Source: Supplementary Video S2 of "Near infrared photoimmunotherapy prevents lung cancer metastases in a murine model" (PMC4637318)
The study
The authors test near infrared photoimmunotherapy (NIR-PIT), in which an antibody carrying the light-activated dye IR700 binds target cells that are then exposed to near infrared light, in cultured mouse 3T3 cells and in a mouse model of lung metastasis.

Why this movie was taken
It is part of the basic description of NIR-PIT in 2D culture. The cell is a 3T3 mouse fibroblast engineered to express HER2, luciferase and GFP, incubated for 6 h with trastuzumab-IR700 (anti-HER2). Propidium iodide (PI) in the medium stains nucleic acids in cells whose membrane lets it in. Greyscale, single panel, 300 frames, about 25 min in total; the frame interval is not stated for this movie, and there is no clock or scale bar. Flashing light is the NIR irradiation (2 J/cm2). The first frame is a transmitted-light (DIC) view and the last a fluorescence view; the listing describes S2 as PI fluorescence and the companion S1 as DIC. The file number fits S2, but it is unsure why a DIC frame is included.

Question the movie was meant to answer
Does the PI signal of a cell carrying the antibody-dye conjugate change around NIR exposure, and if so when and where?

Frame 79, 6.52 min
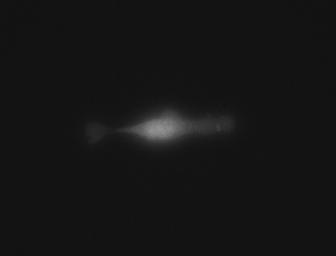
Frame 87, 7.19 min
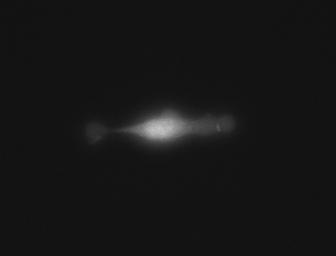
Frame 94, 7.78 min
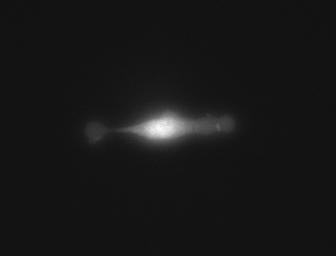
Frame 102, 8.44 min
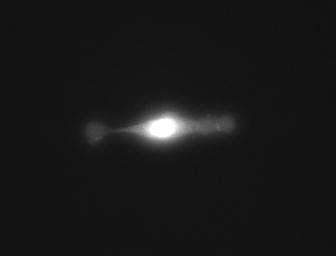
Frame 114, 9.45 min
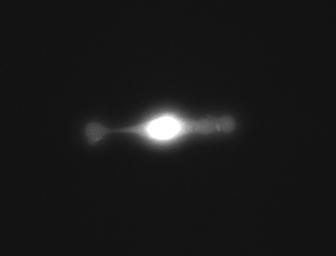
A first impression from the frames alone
A sudden one-sided cloud coincides with a switch from whole-cell loading to selective loading of the probable nucleus. Seen (notes at full frame rate): a diffuse cloud appears in one step at about 7.36 min, and within seconds the centre brightens about half again as fast while the arms do not accelerate. By 8.44 min an oval core is at the camera limit. Inference: a distributed small-lesion leak is followed by a local tear that brings PI to DNA faster. One cell gives only a coincidence in time. A bleb ballooning out of focus, or the nuclear envelope becoming leaky, could also be involved.

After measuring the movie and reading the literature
Dying cell vents a puff; nucleus brightens faster
In one light-killed cell that had been slowly filling with a death dye, a single puff of stained material escaped from its side about seven minutes into the movie, and within seconds the dye gain sped up in the probable nucleus while it levelled off in most, but not all, of the rest of the cell.

This is one event in one cell; no other movie of the paper can test it. Two show transmitted light only, and the PI spheroid does not resolve cells. No marker identifies RNA, the nuclear envelope or pore size. What follows separates what is seen from what is inferred.

Seen. A fibroblast takes up PI everywhere at almost the same relative rate for minutes; the core/lower-body ratio is 1.75-1.79 from frame 64 to 88. At frame 89 a diffuse cloud appears on the upper flank in a single frame, about six times the 99th percentile of local changes in other frames. The cell does not move. The cloud's variance then grows linearly for six frames while its total signal stays roughly constant and its peak falls fourfold. Five sham fits at earlier frames find nothing of the kind. A walled bleb should not behave this way, so I read the cloud as material escaping through a local rupture. That it is PI on RNA is inference.

From the next frames the core gains 9.0 counts per frame against 5.8 before, a slope ratio of 1.51 where earlier windows reach at most 1.39. The gain map is a compact oval, probably the nucleus. Most other regions slow, but the left bulge does not and the right body hardly does. Clipping starts later.

Measurements against a tight link should be weighed. The core is only 3-4% above a smooth accelerating trend, with arms and body 7-13% below theirs. Breakpoints of the core ratio fall between frames 86 and 92 in seven regions, two of them before the cloud, so order is settled only to about 15 s. Total gain is flat, 9,871 before and 9,987 after. The cloud holds more signal than the cell lacks.

The first reader's observation therefore stands, but the proposed mechanism only in part. A tear is well supported. Faster dye delivery through it is not shown; a changed distribution fits as well, through cytoplasmic loss, an opened nuclear envelope or nuclear rounding.

The source paper reports swelling, blebs, PI entry and GFP extruded after rupture, but nothing I read or viewed (Figures 1 and 2, supplement) describes or plots this sequence. The nearest paper, from the same group, shows swelling, bursting and GFP release, with ethidium homodimer entering after rupture. Two-stage permeabilization is known elsewhere. What remains new is the resolved puff after minutes of PI loading, with a nuclear change close in time. It needs many cells, unsaturated PI, GFP and a nuclear marker.

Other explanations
1. Bleb ballooning out of focus. For: blebs are seen in S1 and Figure 1C. Against: no rim; variance grows linearly at conserved mass and the cloud fades within about 40 s. About 8% as the whole explanation; a bleb that bursts belongs to the favoured reading.
2. Drift, flicker, codec or splice. Against: one-sided, no landmark shift, sham fits empty. Whole-cell flickers exist at frames 135 and 143. About 1%.
3. Display nonlinearity or clipping. Against: measured before clipping; core/lower-body ratio constant while brightness roughly triples. About 3%.
4. Nuclear-envelope permeabilization as main cause of the core change. For: the oval alone accelerates and total gain does not. Against: makes no extracellular cloud by itself. About 20%; untested.
5. Nuclear rounding or condensation. For: rounding with rupture is reported in pyroptosis (PMC6294780). Against: the integrated nuclear ellipse also gains faster, 2,193 to 2,953 per frame. About 15%; untested.
6. Loss of the cytoplasmic RNA sink. For: arms and body slow while the core rises. Against: left bulge does not slow. About 20%; untested.
7. Coincidence on a smoothly accelerating rise. For: core only 3-4% above a smooth trend; two of seven ratio hinges fall 2-3 frames early. Against: slope ratio above all earlier values and other hinges at 89-92. About 30%.
Rivals 4-6 compete for the core change only, and may act together.

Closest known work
Nearest: PMC5354669 (opened, passages), same group, Tra-IR700 on 3T3-HER2: water entry, swelling, bursting, GFP release, ethidium homodimer entry only after rupture. Left as new here: in one cell PI loads the whole cell for minutes BEFORE a resolved one-sided venting, and nuclear gain accelerates at about the same time. The difference in entry order may reflect dye size, dose or sensitivity.
PMC5732807 (opened): 3T3/Her cells rupture in the outer quarter at about 50-155 s after light, dose dependent. Differs: no PI; here the vent is on the flank beside the thick body and later.
PMC6294780 (opened, passages): pyroptosis, restrictive pores first, then sudden rupture, with nuclear rounding. Same kind; other trigger.
PMC3720895 (opened, passages): nanosecond pulses, small pores, swelling, later rupture with massive PI uptake. Same kind; other trigger, no plume in passages read.
Eight searches returned no PI-stained plume tied to a nuclear switch; they match titles and abstracts only.

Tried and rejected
Drift, contour shift, splice and flicker at frame 89: excluded. Clipping: excluded to frame 93. Sham cloud fits at five earlier frames: none. Scan of PI spheroid and of S1 DIC: irradiation flashes, a drifting bright particle (frames 74-80) and edge debris only.
Results against my reading: core only 3-4% above smooth trend; total gain flat across the event; left bulge not slowed and right body scarcely slowed; hinge two to three frames before the cloud in two of seven ratios; one of four fit windows failed; fitted cloud mass falls after frame 94; fitted cloud mass (22,000 at frame 89) exceeds the signal missing from the cell (about 8,000), so simple conservation of stain does not close. Fresh PI binding or optical depth could explain that, untested.
Second event at frame 118: left bulge +4.7 / -5.4, boxed signal 38,723 to 30,211 over frames 118-129; core clipped, so no test of coupling. Diffusion in microns not given: no reliable pixel size.

